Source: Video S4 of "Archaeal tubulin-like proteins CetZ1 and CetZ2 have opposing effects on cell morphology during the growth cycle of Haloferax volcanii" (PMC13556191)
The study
CetZs are archaeal cytoskeletal proteins of the tubulin superfamily. The authors use deletions, overproduction, GTPase-site mutants and fluorescent fusions to ask what CetZ2 does at different stages of batch culture in this archaeon, whose cells can be rod- or plate-shaped.

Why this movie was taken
Other movies used CetZ2 overproduced from a plasmid. Here the tag is fused to cetZ2 at its own chromosomal locus, under its native promoter, so the protein is made at native level. Left panel: cetZ2-mChartCHR (CetZ2-mChartreuse). Right panel: cetZ2-mLemCHR (CetZ2-mLemon), a different strain. Both are live cells from rich-medium (Hv-YPCab) culture at 96 h, called mid-stationary phase, placed on agarose pads. Grey-scale fluorescence shows tagged CetZ2; the signal is weak and H. volcanii has some autofluorescence. Three images 15 min apart; the printed clock runs from 00:00 to 00:30 (hours:minutes). A scale bar is drawn in each panel; its length is not stated for this video.

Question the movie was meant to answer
Where is native-level CetZ2 in these cells, and does its distribution change or stay the same between images?

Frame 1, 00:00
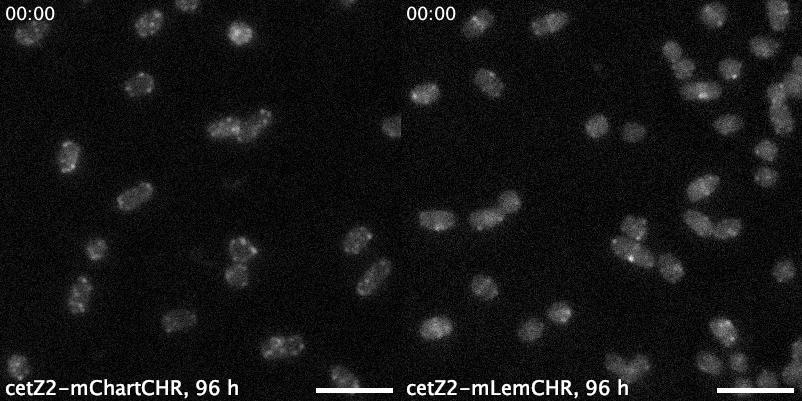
In these stationary-phase *Haloferax volcanii* cells, native-level CetZ2 appears split between a diffuse cytoplasmic pool and small clusters, many of them at the cell edge. CetZ2 belongs to the tubulin superfamily, whose members polymerise when GTP binds between subunits and disassemble after hydrolysis [PMC9856176], so a patch could be a short polymer or a membrane-associated assembly. From other work, its paralogue CetZ1 supports rod shape and motility [PMC11621097], while FtsZ1 and FtsZ2 drive division [PMC8187382]; CetZ2's role is less clear. Because the tag sits at the chromosomal locus, the patches cannot be blamed on plasmid overproduction.

After 96 h in rich medium the cells are mostly stubby ovals or rounded, with few long rods. CetZ2-mChartreuse forms several foci per cell, often along the margins and at the ends, and one elongated cell also holds a hooked line of signal, perhaps a short filament or a row of clusters. CetZ2-mLemon looks more even, with many cells lacking a strong focus. Two elongated mLemon cells each carry a bright patch at one side near midlength, with weaker signal across from it, and an oval has a streak running inward from its side focus. No bright band spans a whole cell. The strain difference may reflect the fluorophore or its effect on assembly, and autofluorescence probably adds to the diffuse signal.

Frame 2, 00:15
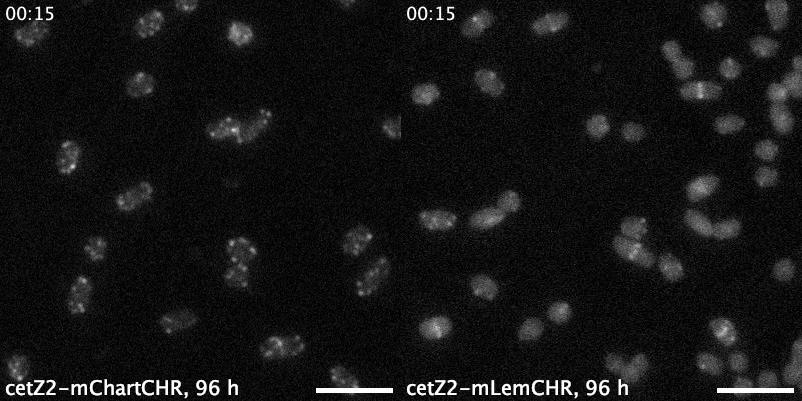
CetZ2 redistributes within 15 minutes in some mLemon cells, gathering into a transverse band near midcell. In the two elongated cells with a bright side patch at 00:00, CetZ2 now spans the cell width: as a fairly even band in one, and as a row of three beads, one of them in the middle, in the other. The beads suggest a patchy assembly more than a smooth ring seen side-on. A shorter oval brightens along a weak central stripe, and another oval has gathered CetZ2 into a curved bar across its middle.

CetZ2 may be polymerising at midcell or being recruited there. A link to FtsZ1 and FtsZ2 is a guess: neither is labelled, neither elongated cell has clearly pinched in, and CetZ proteins have been regarded as shape rather than division proteins [PMC8187382]. CetZ1 also forms irregular midcell structures [PMC11621097]. Elsewhere clusters dissolve or move: a round cell loses its edge focus, and one banded cell loses a focus near its pole. A focus shift could contribute, but would not easily explain both.

CetZ2-mChartreuse behaves more steadily. About three-quarters of its foci are still in place, including the brightest one in most cells, while the rest appear, fade or shift. In the mLemon cells only about a third stay put. Native-level assemblies thus range from lasting to short-lived, though fresh pad conditions may contribute.

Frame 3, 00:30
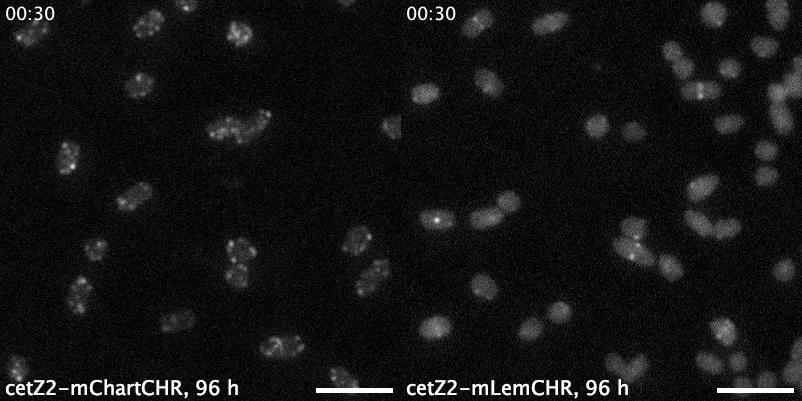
CetZ2's midcell bands prove changeable, and no visible division follows them. In one elongated mLemon cell the three beads have become two spots at opposite cell edges, with little signal between them. This fits a ring seen side-on, but also a band whose middle has disassembled; a small focus change could favour either view. The other banded cell keeps its midcell assembly, now less even. In both, the brightest spot lies on the side that held the patch at 00:00, so that site may anchor or seed the assembly. Neither cell has clearly pinched in, so a role in division remains a guess.

Elsewhere, a cell with several weak foci now has one bright central focus, perhaps through merging or fresh assembly. A rounded cell loses its outer focus and again shows one beside its elongated neighbour, where it had one at 00:00. The curved bar in one oval has broken into weaker spots. The shorter oval's stripe has sunk back to about its 00:00 level; its peak lost about a fifth while the whole cell dimmed by about a tenth, so bleaching alone is a poor explanation. One oval, by contrast, has kept the same side focus throughout.

In the CetZ2-mChartreuse cells most foci again stay in place, and the elongated cell's hooked line is still there, while a minority of foci rearrange. Cell shapes barely change, so native-level CetZ2 redistributes without visible remodelling of the cell.

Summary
CetZ2, a tubulin-superfamily protein made here at native level, occupies a diffuse pool and small clusters in stationary-phase *H. volcanii*. Related proteins assemble with bound GTP and disassemble after hydrolysis, so exchange between pool and clusters is plausible, though not measured here. At 00:00, CetZ2-mChartreuse cells carry several foci, often at margins and ends, while CetZ2-mLemon cells are more even, some with one or a few foci. By 00:15, two elongated mLemon cells with a midlength side patch have spread or gathered CetZ2 into a transverse band, one of them beaded; a shorter oval's weak stripe brightens and another oval forms a curved bar. By 00:30, one band appears as two spots at opposite edges, the other remains but is uneven, the stripe is back near its starting level and the bar has broken up. Another mLemon cell, with several weak foci earlier, now has one bright central focus. The mChartreuse cells stay multifocal, with most foci in place and a minority rearranging. Cell shapes barely change and no division completes, so CetZ2 redistributes without visible remodelling.

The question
The movie answers the question partly. Native-level CetZ2 appears diffuse plus clustered: many, often peripheral foci in the mChartreuse strain, and few strong foci or occasional midcell bands in the mLemon strain (all three frames). Its distribution both changes and stays, to a degree that differs by strain. Over each 15-minute step roughly three-quarters of mChartreuse foci stay where they were, against about a third to two-fifths in mLemon cells, where bands appear by 00:15 and one splits into spots by 00:30. mLemon's weaker contrast probably exaggerates that gap. Three images cannot separate movement from disassembly and reassembly, and one focal plane cannot establish rings. Without an untagged control, autofluorescence cannot be subtracted, and the strain difference leaves the true native pattern uncertain.

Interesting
1. A few mLemon cells place CetZ2 at midcell, and in the two banded rods the brightest spot at 00:30 lies on the side that held the first patch. A lasting edge site may seed a band that comes and goes. I am confident of the bands, but not of their role; CetZ1 also forms irregular midcell structures [PMC11621097], so division is only one option. Co-imaging with CetZ1, FtsZ1 or FtsZ2, in three dimensions and for hours, would test this, as would FtsZ depletion.

2. The two fusions differ: mChartreuse cells keep many foci in place, mLemon cells have few strong ones and lose them sooner. The tag may alter assembly or turnover, or brightness may alter detection. The difference is clear; its cause is not. Untagged and tag-only controls, matched protein levels, swapped linkers and functional tests would help separate these explanations.

3. Most mLemon cells look smoother by 00:30, although a few keep or gain bright foci. Detectable foci fall by about two-fifths, while whole-cell signal falls by less than a tenth and cell outlines stay equally sharp, so bleaching or defocus alone is unlikely; small clusters may dissolve on the fresh pad. The mChartreuse cells show no such loss, so the effect may belong to the tag. I have moderate confidence. In the paper's other movies, plasmid-made CetZ2-mTq2 at 96 h rearranges markedly over 30 minutes, while the E212A GTPase-site mutant keeps most of its pattern, which suggests that turnover needs hydrolysis. Imaging that mutant at native level, with spent-medium pads and photobleaching recovery, would test this.

